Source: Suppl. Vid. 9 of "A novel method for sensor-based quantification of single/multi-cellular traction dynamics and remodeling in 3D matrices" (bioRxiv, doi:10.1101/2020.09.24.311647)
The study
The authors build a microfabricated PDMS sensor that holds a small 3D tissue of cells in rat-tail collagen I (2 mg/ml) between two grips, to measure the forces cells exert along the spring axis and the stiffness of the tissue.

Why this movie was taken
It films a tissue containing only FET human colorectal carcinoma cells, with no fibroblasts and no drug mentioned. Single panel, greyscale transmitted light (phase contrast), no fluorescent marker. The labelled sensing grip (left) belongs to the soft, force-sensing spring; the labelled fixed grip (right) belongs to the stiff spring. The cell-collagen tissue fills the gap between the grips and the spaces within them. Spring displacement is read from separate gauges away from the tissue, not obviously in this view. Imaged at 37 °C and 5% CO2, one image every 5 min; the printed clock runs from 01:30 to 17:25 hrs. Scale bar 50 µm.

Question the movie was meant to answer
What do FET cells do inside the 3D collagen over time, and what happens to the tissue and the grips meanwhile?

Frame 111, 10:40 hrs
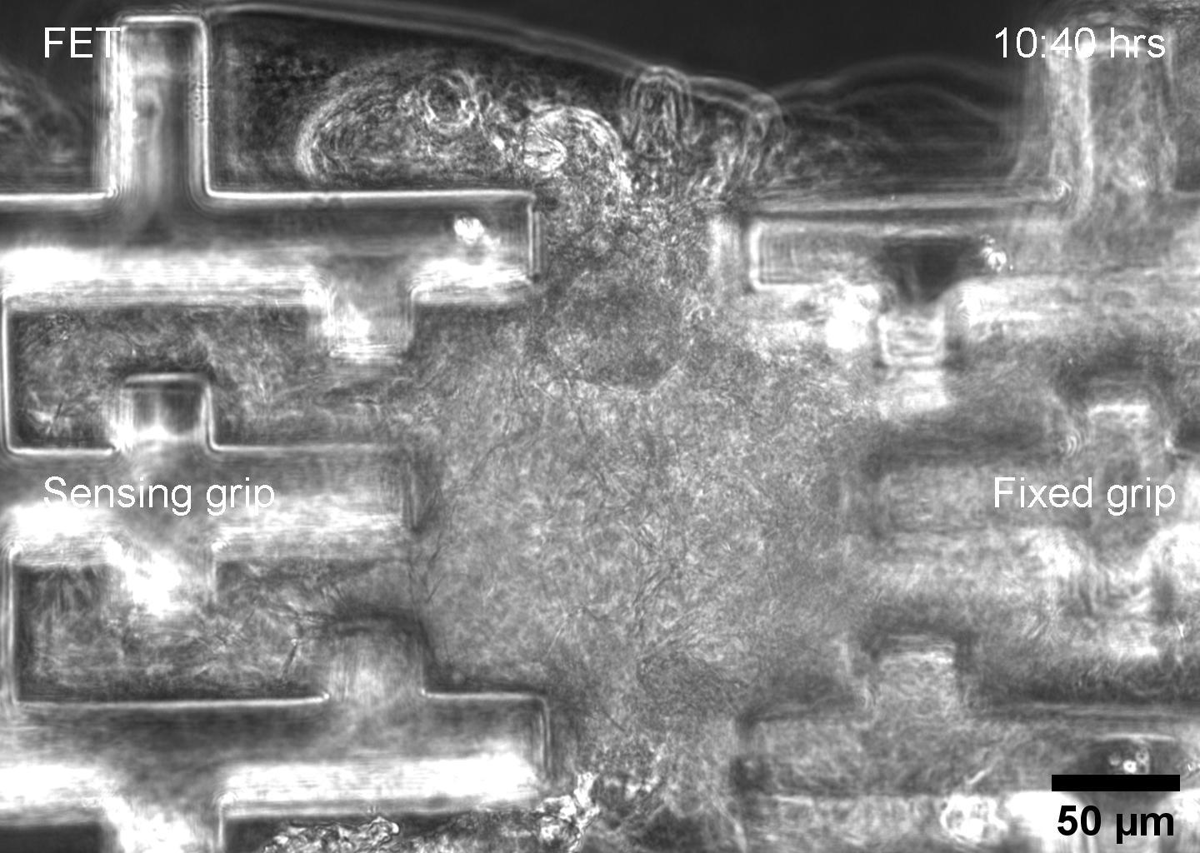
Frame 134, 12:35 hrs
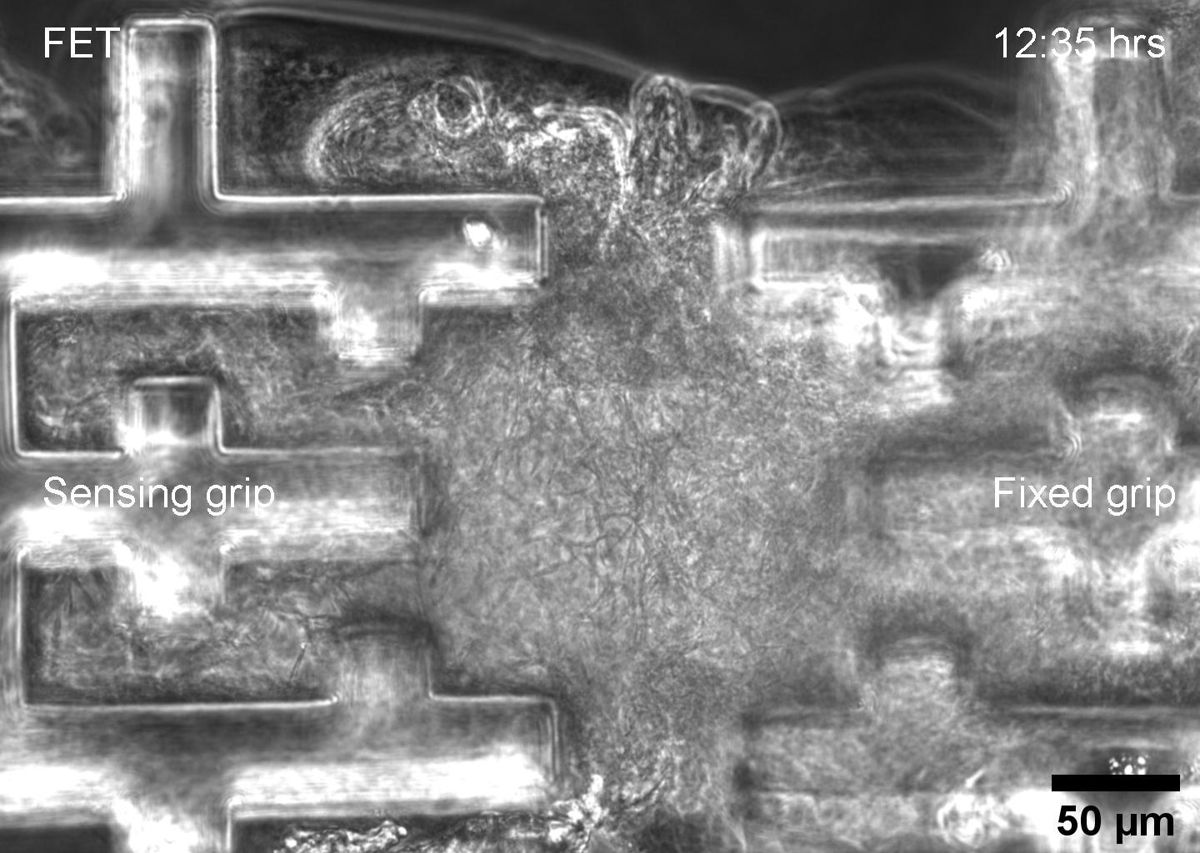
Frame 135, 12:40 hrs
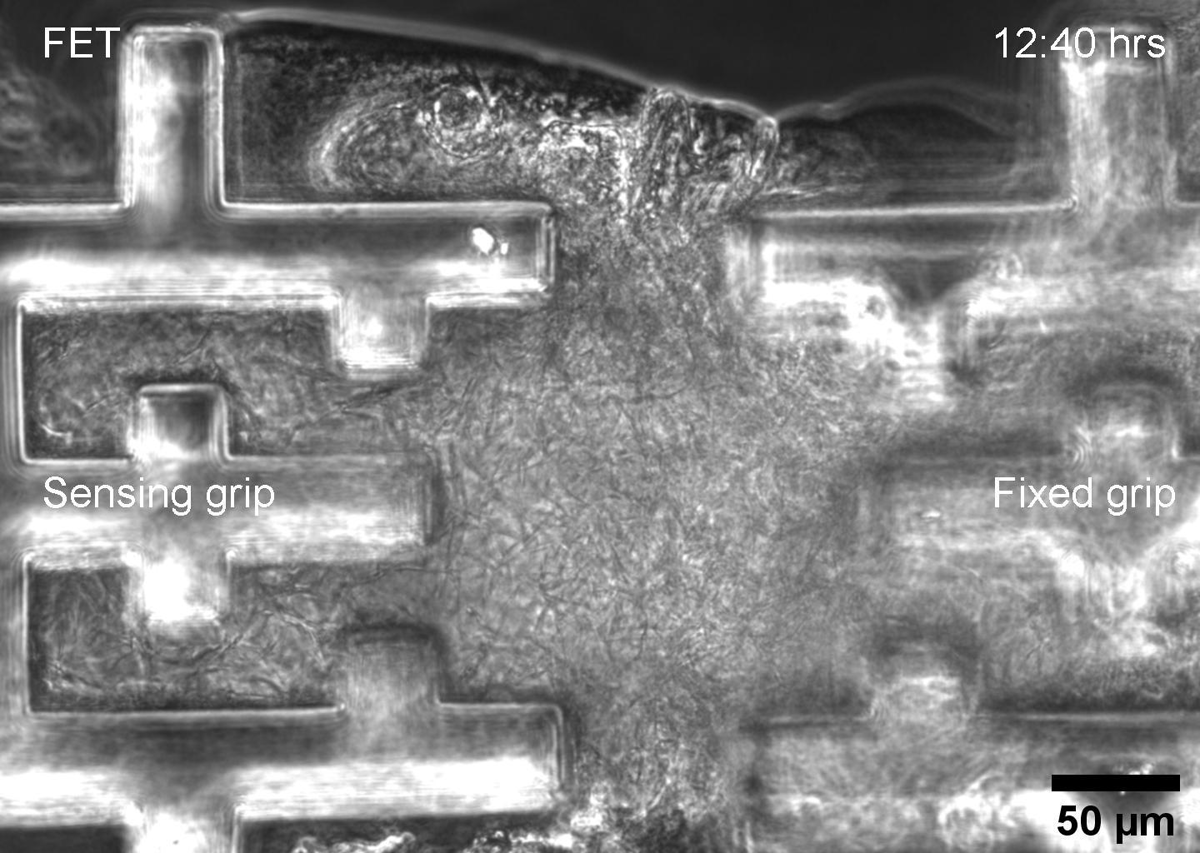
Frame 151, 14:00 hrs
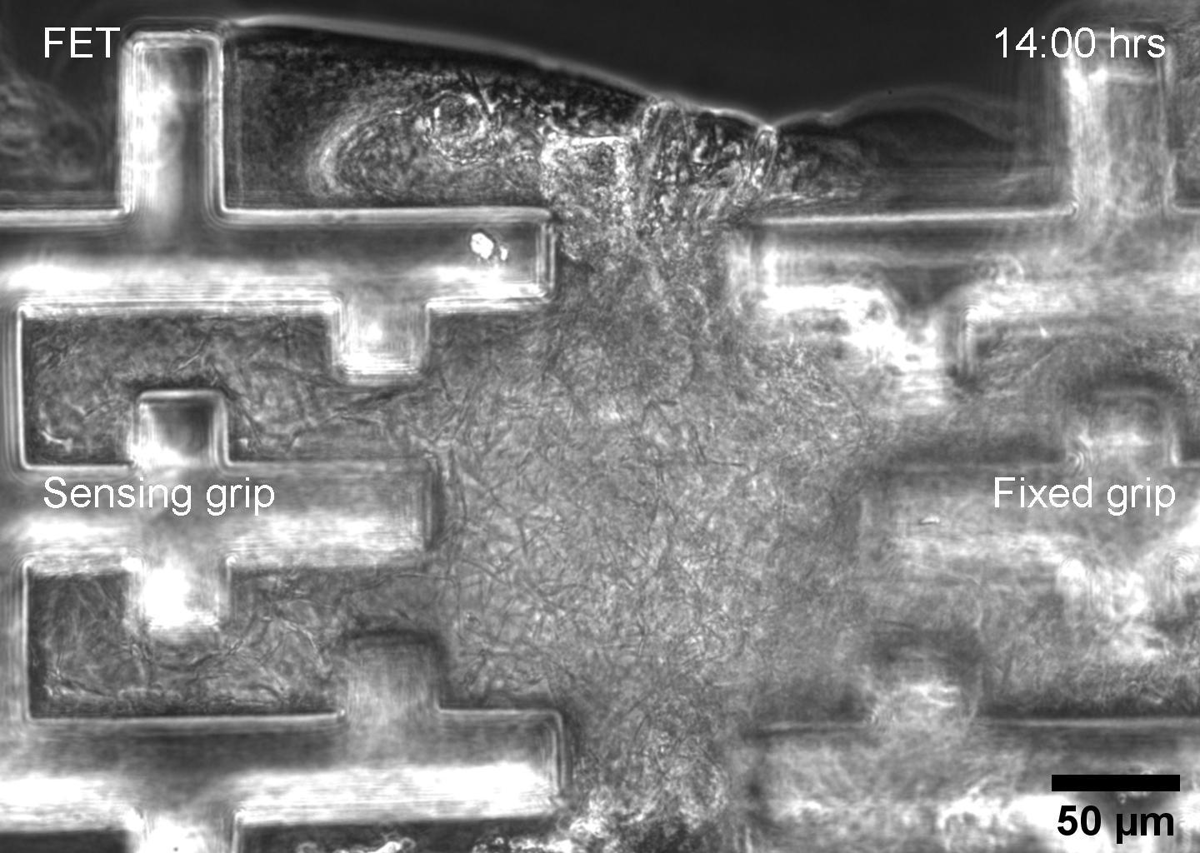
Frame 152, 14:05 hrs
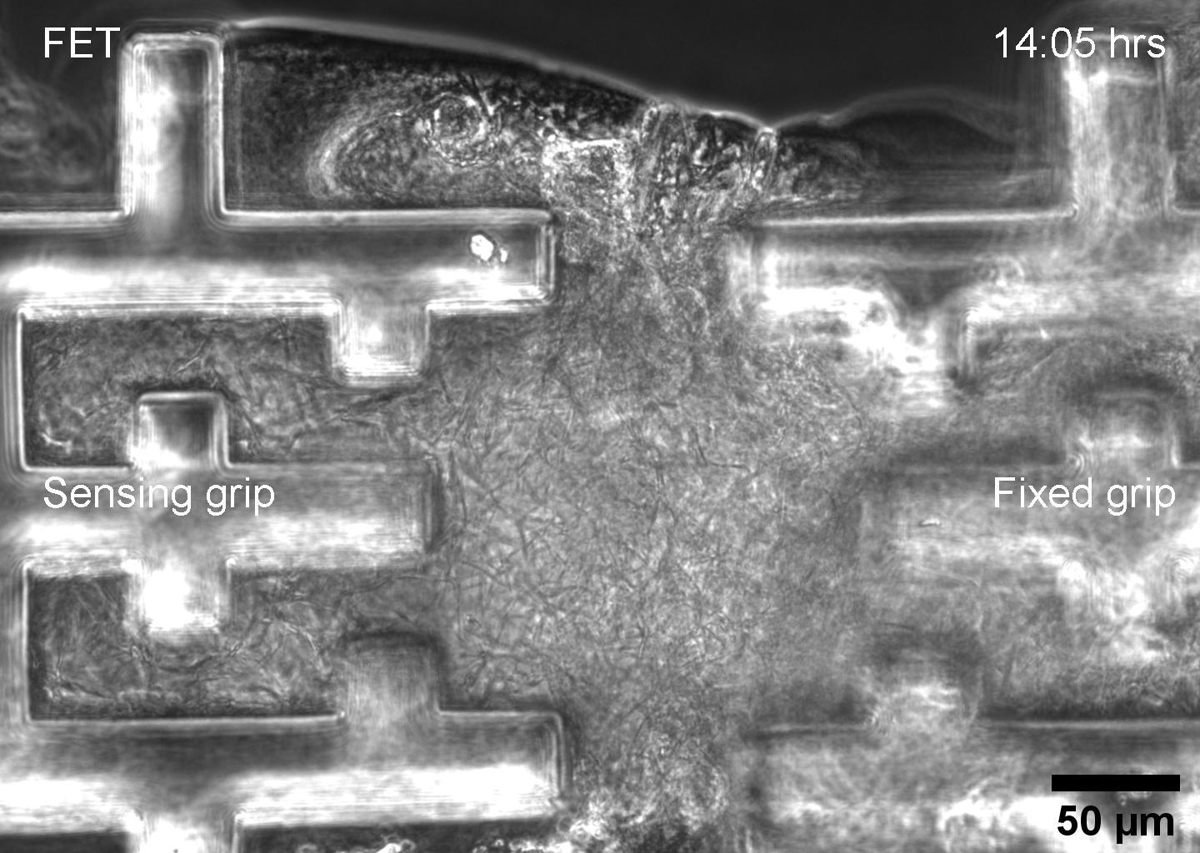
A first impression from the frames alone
A smooth-fronted, probably multicellular lobe enters the collagen neck, and a round body buds at its deep edge. Seen: a convex border forms in the neck from about 09:10-10:40. It is lost at the 12:40 refocus and returns by about 13:15. By 17:25 there is a multi-lobed body with a round tip about 22-25 µm across. By eye, the deepest edge lies roughly 15-20 µm farther from the upper arm at 17:25 than at 10:40, though the two times are in different focal planes. New argument: the particle on the upper sensing arm and the nearby arm edges look similar at 01:30 and after about 15:05. The sensing-side focus is therefore close to matched, yet no such lobe is visible at 01:30, so refocusing alone is a weaker explanation. Inference: a cohesive carcinoma mass pushes or flows into collagen without fibroblasts and without visible spiky leader cells. A fluid-filled pocket, a cyst, division in place or settling would also give a smooth border.

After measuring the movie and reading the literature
Cancer cell clump already inside collagen changes shape
In the one tissue filmed, the smooth lobe that seems to enter the collagen is most likely a clump of colon cancer cells already there within the first three hours or so; its edge later pulls back and then a round bulge pushes out.

First, what is missing: start and end cannot be compared at the same focus, because collagen no longer matches itself between frames 136 and 192, and there is no cell label. This is one lobe in one specimen.

The reader saw a smooth lobe enter the collagen neck and bud at its deep edge. The shapes are real, but 'enter' is not supported. The border is easy to see at 10:05-11:30, and a multi-lobed body with a round tip about 23 um wide is present at 17:25.

Because refocusing changes the border, I asked where the picture keeps rearranging. Ten-minute texture correlation is lower in the lobe (0.45-0.70) than in collagen (0.80-0.99) in 10 of 10 windows. By 02:45-04:25, 93% of the later footprint is already active, and the active area is similar at the end, 2726 against 2859 square um. At 01:45-02:35 the figure is 15-70%, depending on threshold. So the mass was probably in place hours before its outline became smooth. The test marks visible cells in Vids. 8 and 10, but also blank medium, the clock and an unexplained patch; alone it cannot tell cells from fluid. Granular texture and the authors' outlines favour cells.

The front moves both ways. With a flat focus gauge, the traced rim goes out about 4-6 um by 08:45 and back about 8 um by 11:15. The activity map supports the retraction, but not the slow outward leg before frame 82. From 12:40 a local bulge goes about 17 um beyond drift in 4.75 h. Its zone is static at 09:45-13:55 and active afterwards, though it was partly active earlier too. Focus drifts in this block, so the distance is less certain than the event. Collagen ahead is not shoved forward; collagen on the right, but not the left, moves toward the lobe. The mechanism is untested, and the bulge may be one cell, a division or a few cells.

The source paper largely has this: FET clusters combine into spheroids that continuously change shape, and Fig. 7B outlines a body in this neck in 4 of 4 panels. The passages read do not describe the retraction or bud. The '6 hrs' panel looks like frames after 12:40, unresolved. Nearest outside work opened is outward movement from colon cancer spheroids in collagen; coalescence and inward pull are also known. What remains is a modest detail of one cluster.

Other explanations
(a) New mass flowing into the neck when the border appears: against, 93% of the footprint is active by frames 16-36 and area changes little; 0.08. A local late advance of the tip is still allowed.
(b) Refocus artefact: visibility and contrast change at frame 135 and focus drifts afterwards; against, the retraction occurs at a flat focus gauge in two measures. About 0.05 for the whole lobe, 0.30 as a major part of the late advance.
(c) Fluid pocket or cyst: the activity test alone cannot exclude it, because featureless medium also decorrelates. Against: the lobe interior shows granular texture and the authors outline it as cells; 0.05. A small lumen is not excluded.
(d) Division or one rounded cell as the bud: possible at about 23 um; not resolvable; compatible with the best explanation.
(e) Settling or tissue drift: against, 11-15 px of drift against 57 px for the tip.

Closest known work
Nearest: source preprint 10.1101/2020.09.24.311647 (opened): same specimen, reports cluster merging and continual shape change and outlines this body. Left as new: only the front trace with its retraction, and the terminal bud.

PMC4673294 (passages opened): HCT116 and SW620 colon cancer spheroids in 2 mg/ml collagen I, time-lapse; outward movement of single cells or small groups, static spheroids when KRS is suppressed. Differs: pre-formed spheroids, dissemination rather than a smooth lobe.

PMC8358442 (passages opened): ovarian cancer spheroids coalesce early and later become smooth. Differs: suspension culture, lumen.

PMC4791242 (passages opened): fibrosarcoma spheroids in collagen pull beads inward before invading. Differs: mesenchymal cells.

PMC13738475 and PMC7192581 (not opened; abstracts): force oscillations of fibroblast spheroids; collective spheroid contractility in collagen. Related by theme only.

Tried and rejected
Phase correlation of arm ends across refocus jumps: unreliable (cc 0.44-0.7 for most frames before 135), replaced by within-block cumulative tracking. The bright arm-top ridge hops between ridges, not used for final numbers. Long-lag collagen correlation as a focus match failed for most distant pairs. A first front script returned no output, replaced by a check. Static images of frames 1-14 do not show the lobe clearly. The lower-left active patch was not explained. Two searches for apolar collective invasion returned nothing relevant.

